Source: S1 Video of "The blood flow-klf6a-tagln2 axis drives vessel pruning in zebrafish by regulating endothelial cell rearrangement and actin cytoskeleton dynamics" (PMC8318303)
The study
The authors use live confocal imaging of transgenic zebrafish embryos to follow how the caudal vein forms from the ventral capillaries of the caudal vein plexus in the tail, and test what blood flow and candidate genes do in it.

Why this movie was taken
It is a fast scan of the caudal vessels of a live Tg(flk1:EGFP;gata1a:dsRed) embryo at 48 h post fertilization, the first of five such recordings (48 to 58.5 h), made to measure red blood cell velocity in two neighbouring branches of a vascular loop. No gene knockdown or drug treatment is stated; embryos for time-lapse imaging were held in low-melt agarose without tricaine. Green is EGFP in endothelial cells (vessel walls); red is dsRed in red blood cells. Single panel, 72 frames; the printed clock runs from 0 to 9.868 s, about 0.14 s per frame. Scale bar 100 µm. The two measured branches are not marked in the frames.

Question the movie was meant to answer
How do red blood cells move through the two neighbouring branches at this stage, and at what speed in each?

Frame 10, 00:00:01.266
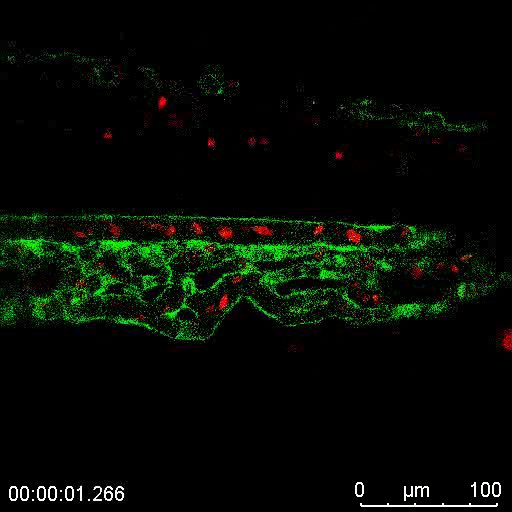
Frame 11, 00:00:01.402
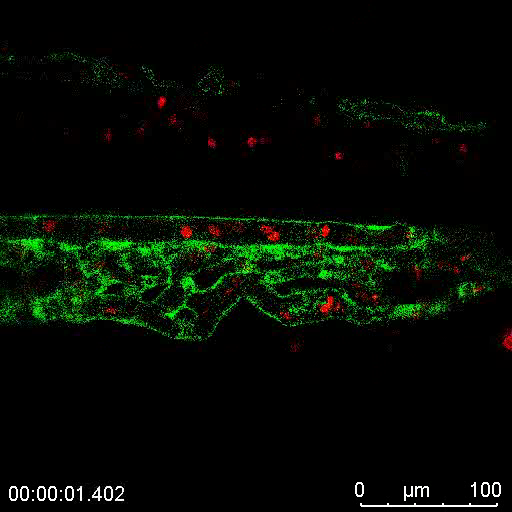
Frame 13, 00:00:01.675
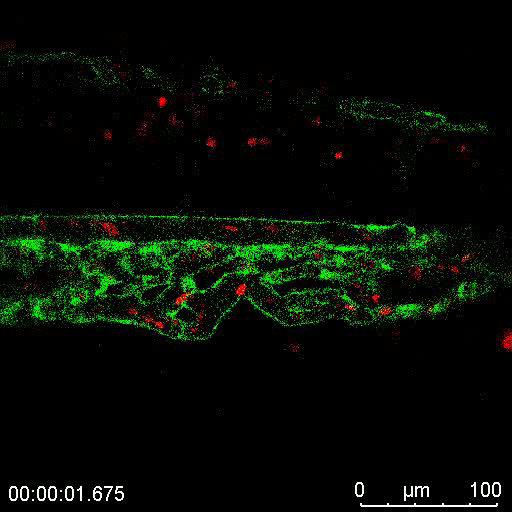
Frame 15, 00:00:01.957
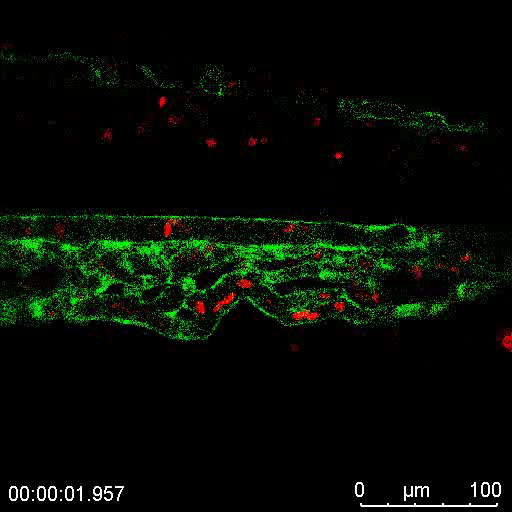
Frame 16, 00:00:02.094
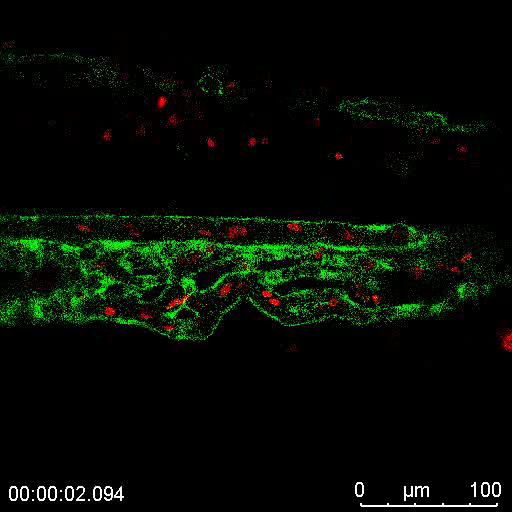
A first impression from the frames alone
Gaps and trains of erythrocytes in the artery seem to reappear in the ventral channel about 0.55 s later. Seen: the artery is nearly empty at 0.69 s, and the venous stretch empties by 1.27 s. An arterial train at 0.83 s precedes the venous group at 1.40 s. The artery is sparse at 2.50-2.78 s and the vein is nearly empty at 2.78-3.20 s. An arterial train at 3.06 s precedes bright venous cells at 3.61 s. The artery is sparse at 8.76 s and the vein is nearly empty at 9.31 s. An arterial train at 9.03 s precedes a refilled channel at 9.73 s. Inference: groups of red cells pass round the tail turn almost intact, so artery and ventral channel are probably joined by a short connection that spreads them little. At the pooled arterial speed, 0.55 s covers roughly 200-230 µm, about the path from mid-artery round the tail turn to the partition. This gives an aliasing-resistant speed estimate and offers an alternative to the notes' idea that the groups arise at plexus branches. The episodes were picked after the fact.

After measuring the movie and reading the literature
Red-cell groups round the tail arrive half-second later
In recordings of what is probably one zebrafish embryo, crowding and thinning of red blood cells in the tail artery tends to reappear about half a second later in the vein below, as expected if blood flows round the already known tail-end connection.

Three tests are missing: no single cell could be followed round the tail turn, no movie lacked flow, and the five recordings share one notch and loop, so they are probably one embryo. Everything below is limited to that.

Blood in the tail runs tailward in the caudal artery and returns in the ventral vein. The first reader saw crowded and empty stretches of artery reappear ventrally about 0.55 s later. In the main movie, distal arterial dsRed correlates with the partition and notch four scans later (r about 0.4). Three of three named gaps hold, but one of three named trains is clear, and the second half alone is not significant. Individually 3 of 5 movies peak at lag 4; S3 and S5 do not. A within-artery positive control is itself significant alone in only 2 of 5, so single movies are weak tests. Pooled, r=0.35 at lag 4 against 0.04 at lag 0, and S2-S5 without the first movie give 0.32; no surrogate of 2,000 matched either.

Static brightness correlates with neither vessel, and removing the cardiac band leaves the peak. A pooled map advances from artery tip to turn, ventral channel, notch and headward over lags 1 to 5, with a small lag-2 spot. The simplest reading is transport of red cells round the tail. That the cells are the same, or the link short and single, is inferred: about 12% of variance is shared and the upper plexus channel also lights up. 'Almost intact' overstates it.

The connection is not new; PMC8971683 states a caudal anastomosis, and checks agree. Only the measured lag is left as new. The source passages and figures I opened do not report it.

The speed estimate needs correcting. My traced path is 240 µm to the partition and 314 µm to the notch, giving 500-570 µm/s. Pooled displacement gives about 550 µm/s in the artery at one scan only, and 460-480 µm/s ventrally at one and two scans; single movies scatter widely.

The paper plots 120-180 µm/s in two branches from these movies, but about 470 µm/s in the control caudal vein. At 0.139 s per scan, automatic nearest-neighbour linking gives about 100 µm/s whether frames are ordered or shuffled, in 5 of 5 movies. Aliasing is thus possible, not shown: Methods cite 29 ms scans, loop-only S1 is below its null, and weak shoulders near 200 µm/s remain. The original fast scans, or a line scan in each branch, would decide.

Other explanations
1. Shared brightness or focus change (about 2%). For: S1 partition 0.24 at lag 0. Against: pooled lag 0 is 0.04; static background uncorrelated; no drift.
2. Heartbeat locking, about 2-2.6 Hz, without shared cells (about 6%). For: S1 partition bumps at lags 0 and 7. Against: the peak survives removal of 1.8-3.0 Hz and of all above 1.8 Hz; no periodic side peaks in the pool. Heart rate was not measured.
3. Chance or selection (about 3%). For: S1 second half, S3 and S5 are negative alone; episodes were picked afterwards; I chose the windows and their sum. Against: lag 4 was fixed beforehand from S1, and S2-S5 pooled reproduce it.
4. Separate routes from a common upstream source, such as intersegmental vessels or plexus capillaries (about 9%). For: upper channel at lag 3. Against: the map passes artery tip and turn in order, though the lag-2 spot is small.
5. Venous groups arising at plexus branches: may add variance, not excluded, but does not predict the arterial lag.

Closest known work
Nearest opened: PMC8971683 (passages). It states that arterial blood passes to segmental arteries or directly to the vein by an anastomosis at the caudal end (embryonic circulatory loop), in fli1:gfp;gata1:ds-red embryos. Same: the connection inferred here. Differs: 3 dpf amputation study; no density lag in the passages read. Left as new: only a measured transit lag of about 0.5 s with preserved density fluctuations, in probably one embryo.
PMC9251365 (passages): defines the tail junction where caudal artery joins caudal vein; 100 fps tracking, 2-6 dpf. Differs: no artery-to-vein correlation seen.
PMC10706262 (passages): artery makes a loop towards the caudal vein in a similar line. Differs: pillar morphology.
PMC10721208, PMC5054008 (passages): flow models of the caudal plexus; no transit measurement in the passages read.
PMC6592569 (not opened, abstract start): time-shifted pixel cross-correlation in human retinal capillaries; similar method.
PMC1955438 (not opened, abstract start): laser-scanning velocimetry in the dorsal aorta.

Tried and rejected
Shared brightness: background uncorrelated. Cardiac locking: band-stop leaves the peak. S1 second half and frames 21-72: no significant peak. S3, S5: no lag-4 peak alone. Mid-artery positive control: significant alone in 2 of 5. Artery displacement at lag 2: below null. Ventral peak advance across lags: too noisy for a speed. Loop-only displacement in S1: below null. Nearest-neighbour tracking: same as shuffled in 5 of 5. Windows and path were placed by hand.

